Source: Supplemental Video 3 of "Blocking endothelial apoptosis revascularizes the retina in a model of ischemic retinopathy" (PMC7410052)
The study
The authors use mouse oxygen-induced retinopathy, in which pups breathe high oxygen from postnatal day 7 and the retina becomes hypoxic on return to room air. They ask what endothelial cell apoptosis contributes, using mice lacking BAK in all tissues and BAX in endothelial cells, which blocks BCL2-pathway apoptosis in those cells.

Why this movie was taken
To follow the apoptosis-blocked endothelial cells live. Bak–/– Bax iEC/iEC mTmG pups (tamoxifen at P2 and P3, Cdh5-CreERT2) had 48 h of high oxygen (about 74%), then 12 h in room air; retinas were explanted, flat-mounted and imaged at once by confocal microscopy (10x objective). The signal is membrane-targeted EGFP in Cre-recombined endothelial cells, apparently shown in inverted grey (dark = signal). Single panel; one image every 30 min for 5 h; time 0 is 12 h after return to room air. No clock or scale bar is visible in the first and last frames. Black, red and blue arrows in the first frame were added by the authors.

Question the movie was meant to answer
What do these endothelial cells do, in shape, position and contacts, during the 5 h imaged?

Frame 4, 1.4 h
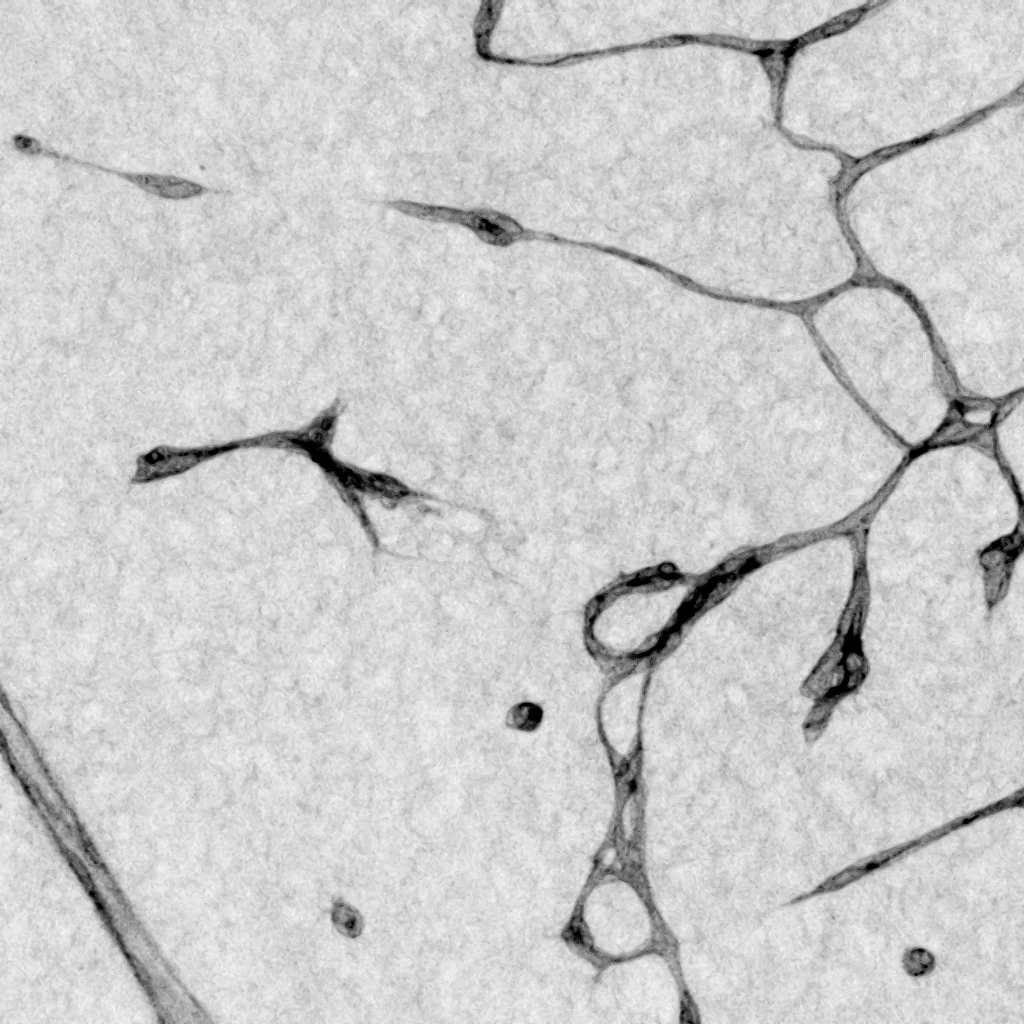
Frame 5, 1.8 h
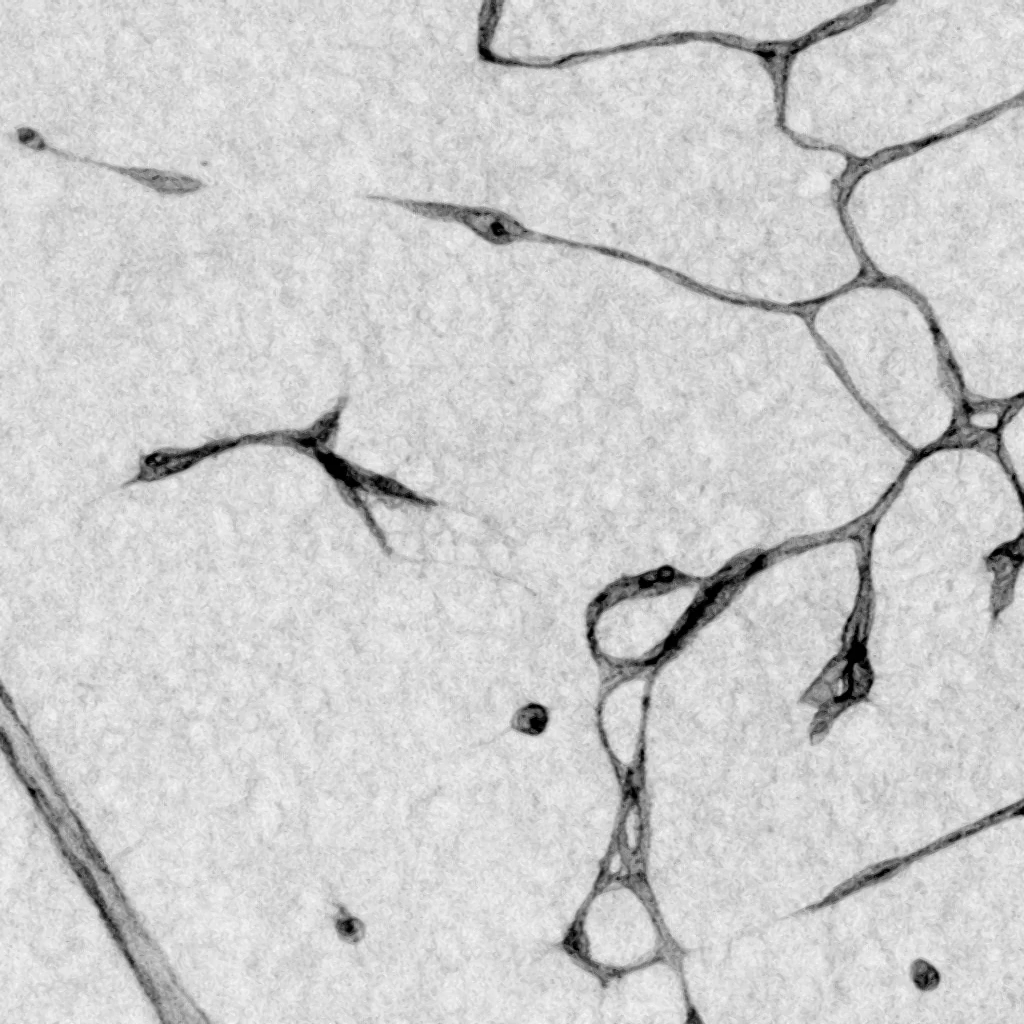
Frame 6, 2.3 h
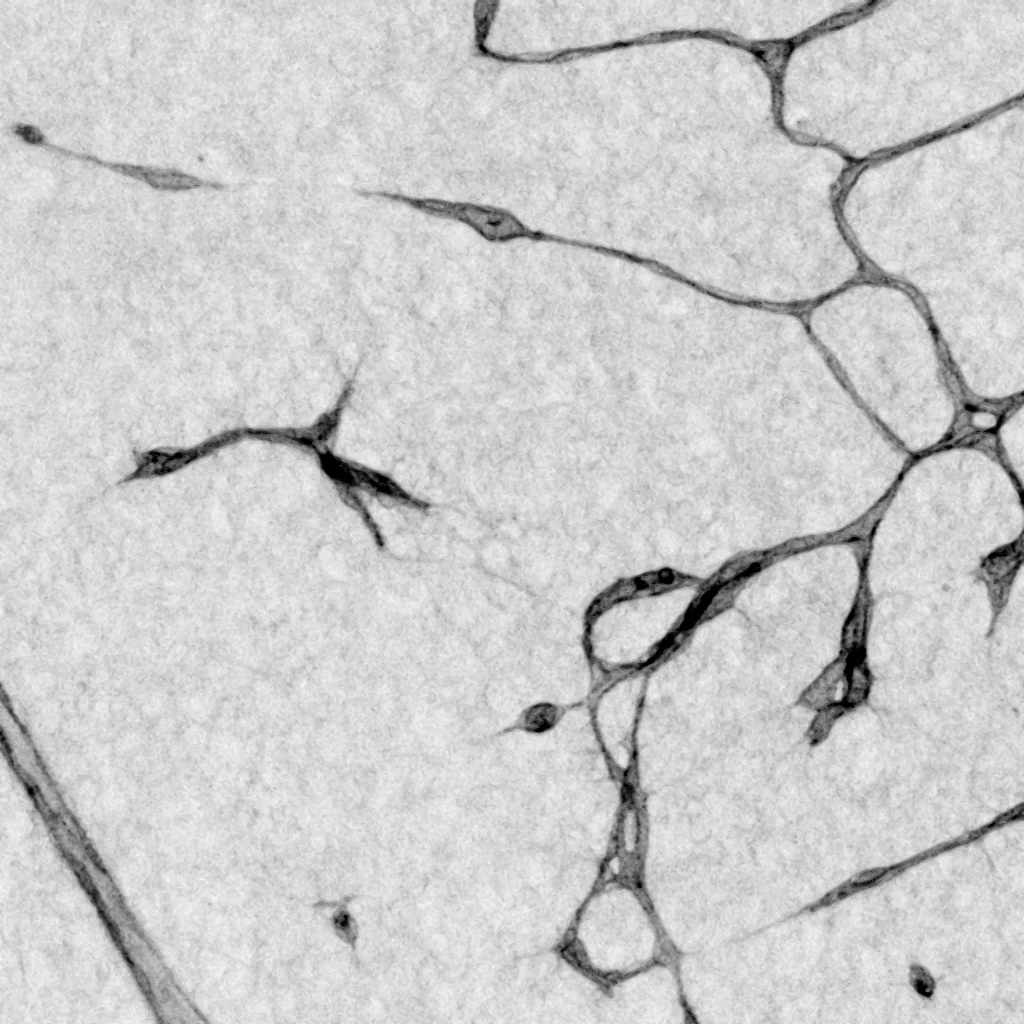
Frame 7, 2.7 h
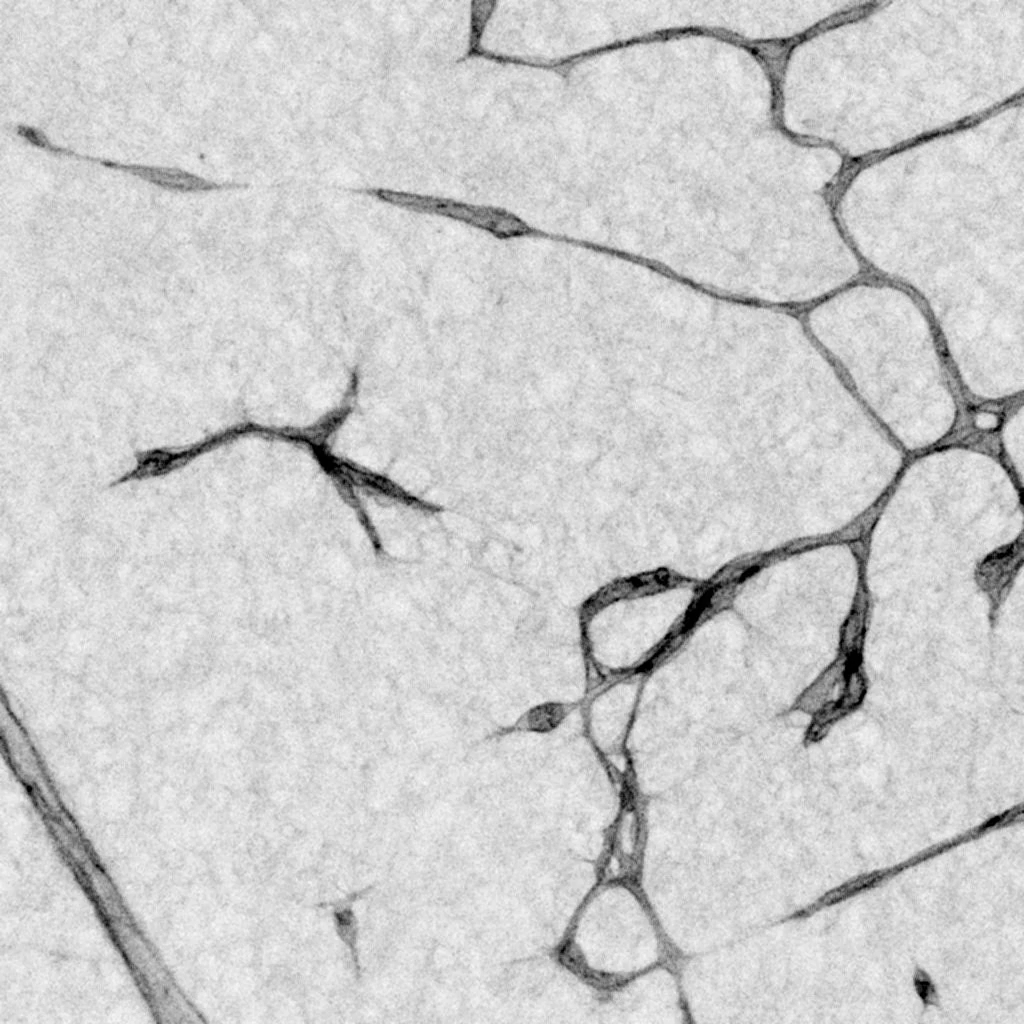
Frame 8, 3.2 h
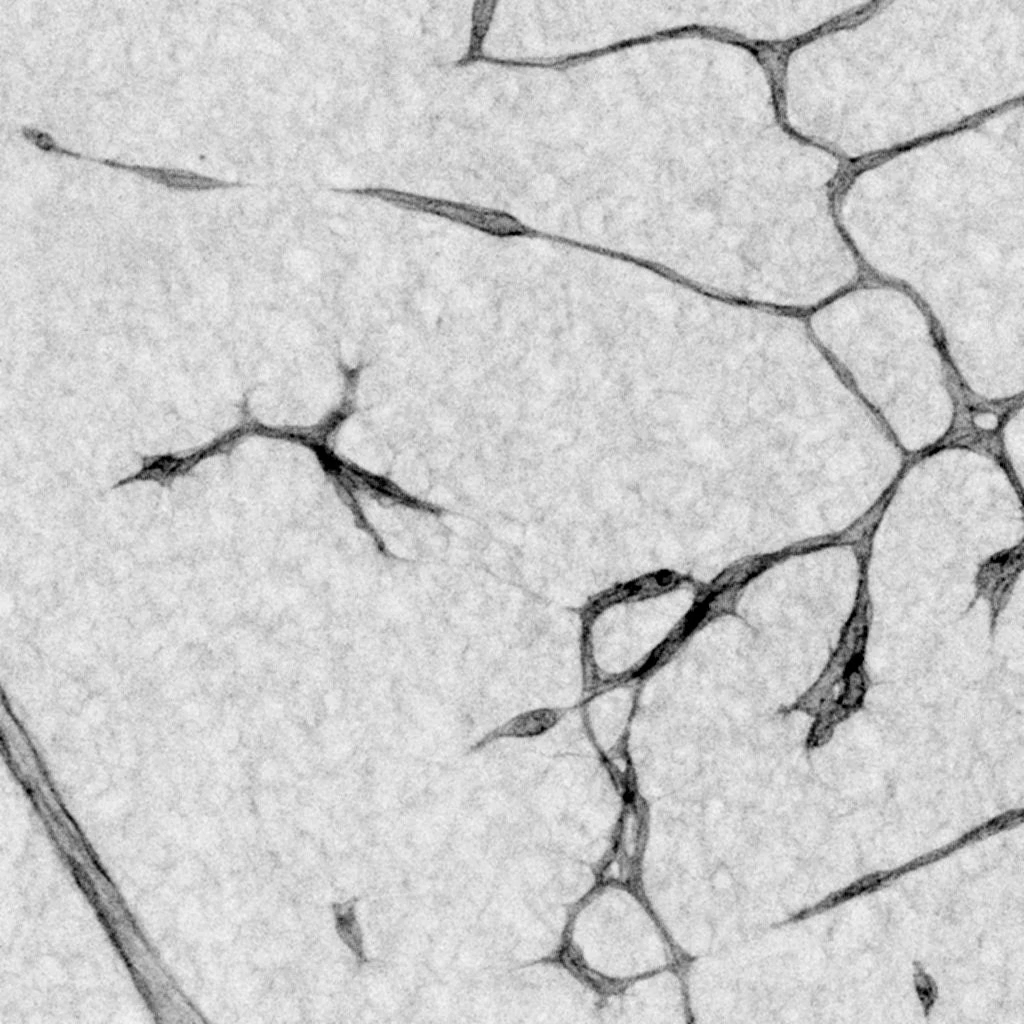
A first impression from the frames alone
A stranded single cell docks on the network and then elongates outward, in effect becoming a one-cell branch. Seen: the cell is round at 1.4 h, has a fine process at 1.8 h, reaches the loop wall near a node at 2.3 h, then lengthens strongly away from the network while its link persists to 5.0 h. Inference: a survivor could add a sprout-like branch from outside instead of the network growing one, and docking may trigger or permit outward polarity, as with front-rear polarity after adhesion. The outward process may instead be a coincidental second protrusion, and overlap could mimic contact. If real, blocking apoptosis would change how branches are made as well as how many cells survive.

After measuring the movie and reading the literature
A stray vessel cell joins and stretches both ways
One lone round blood-vessel cell links to a nearby vessel network and ends up as a long, one-ended spike on it, but its outward process is already there before the link is visible, so joining is not shown to trigger it, although it ended up stretching more than the seven cells or bodies that stayed unattached.

Untested here: junction formation, single-cell identity, a sleeve beneath the cell, and any comparison with normal apoptosis. The movies carry one label and no control with intact apoptosis.

The event itself is real, in one cell. A lone endothelial cell, round for the first 1.5 h (eccentricity 0.50-0.64), is linked to a vessel node at 2.0 h and by 5.0 h is a spindle at least 135 px long with one free end. The first reader's times need correcting: the first two frames are one time point with and without arrows, so the interval is 30 min, as the paper's figure and set-up drawing confirm.

The link is probably a true attachment. It stays at one node for 3 h, thins at 3.0-3.5 h and then strengthens, and the node shifts towards the cell relative to distant landmarks. The gap closes within one interval, so who bridged it is unknown.

The proposed trigger does not hold. A process pointing away from the network is found in 3 of 4 time points before the visible link (p=0.003, 0.005, 0.089 and 0 of 1,000), on the axis the arm keeps later. An unrestricted search is weaker (best p=0.023 at 1.5 h). A trace on the network side at 0.5 h (p=0.018) means an unseen earlier contact cannot be ruled out. In the two other bodies that link, in Videos 1 and 2, the far end also extends first.

Lengthening does not need contact. Of 7 isolated bodies that stay in frame and never visibly touch anything, 5 lengthen at least 1.4-fold and 3 at least 1.8-fold. But the docked cell lengthened at least 3.0-fold, more than 7 of 7, and two of the seven hardly changed. Pixel gain after 2.0 h is similar in the docked cell and the two best free cells (46, 39 and 42 px). A boost from attachment therefore remains possible but rests on one cell.

The simplest account is that this survivor became a bipolar spindle on an axis it already had; the end that met a vessel became the connection and the other was left as a spur. An empty basement-membrane sleeve could set the axis, as the authors propose for other cells, but that is inference.

The paper already shows this cell as Figure 3G cluster 3 and says isolated cells act like tip cells and reconnect. The outward lengthening is visible there but not discussed. Earlier mesentery work proposed that stranded segments rejoin networks, without live tracking. This is an example of the paper's main finding with a small unreported detail.

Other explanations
1. Docking triggers outward polarity (about 5%). Against: process detected before contact in 3 of 4 time points and in 3 of 3 linking bodies. For: an undetected earlier contact is possible (frame 3 inner trace, p=0.018).

2. Docking does not start but boosts outward growth (about 20%, not excluded). For: docked cell lengthens at least 3.0-fold, more than 7 of 7 unattached bodies. Against: n=1; in pixels the gain after 2.0 h (outer arm +46 px) is like that of free cells over the same frames (main lower-left +39 px, Video 1 top +42 px) and the Video 1 arrow cell gains 75 px in 2 h before linking. Test needed: several docked and undocked cells of equal starting shape; not available.

3. Overlap mimicking contact (about 10%; can coexist with the best explanation). For: 10x projection-like images, link thins at 3.0-3.5 h. Against: link recurs and thickens at one node, and the node shifts towards the cell. Test needed: z-stack, VE-cadherin or ZO-1; not available.

4. The network reached the cell rather than the reverse (about 25% for who bridged the gap; separate question). The gap closes within one 30-min interval; one label cannot resolve it.

5. Recovery from explantation or settling sets the timing (about 25% as a contributor). For: drift stops by frame 5, and 3 of 7 free bodies lengthen at least 1.3-fold by 2.5 h. Against: 4 of 7 do not, so onset is not common to all; fixed 48+12 RA retinas also show sprouting clusters (Fig 3H).

6. Focus or duplicate-frame artefact (<3%): the duplicate precedes the event; area and integrated signal are steady.

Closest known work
PMC7410052 (source, opened): same cell and same link, Fig 3G cluster 3. Left as new: the order (outward process before link) and the blind spur; both are small details.

PMC3655287 (opened), nearest outside paper: endothelial segments left by vessel regression proliferate and appear to rejoin regrowing rat mesentery networks. Same: survivors reused. Differs: fixed tissue, segments rather than one cell; its authors say islands were not tracked over time and direct connection was not shown.

PMC4350846 (passages opened): before/after imaging of cultured mesentery; passages read do not track island joining.

PMC6045577 (passages opened): intravital imaging of sprouting and sprout fusion in mouse cornea; passages read do not describe a lone cell docking.

PMC3493275 (not opened, abstract only): vascular islands during network growth.

PMC4401640 (not opened, abstract only): vessel regression as 'anastomosis in reverse'.

PMC2528254 (not opened, abstract only): model of dispersed endothelial cells forming networks and sprouts.

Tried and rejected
A first radial search used a null contaminated by other cells and did not detect the frame 5 process. A masked local-contrast test did (p=0.023 uncorrected), and a test limited to the later axis detected it in frames 2, 3 and 5; that axis was chosen after seeing the later frames. My earlier idea of a near-common onset in all cells was dropped: by 2.5 h only 3 of 7 free bodies had lengthened 1.3-fold. The claim that free cells lengthen 'just as far' was narrowed to pixel gain in some cells, since fold change favours the docked cell. The 4-MAD mask misses thin threads, so lengths are lower bounds. Lengths were not converted to micrometres, so comparisons between movies rely on fold change. Literature searches found no closer match among openly licensed papers.

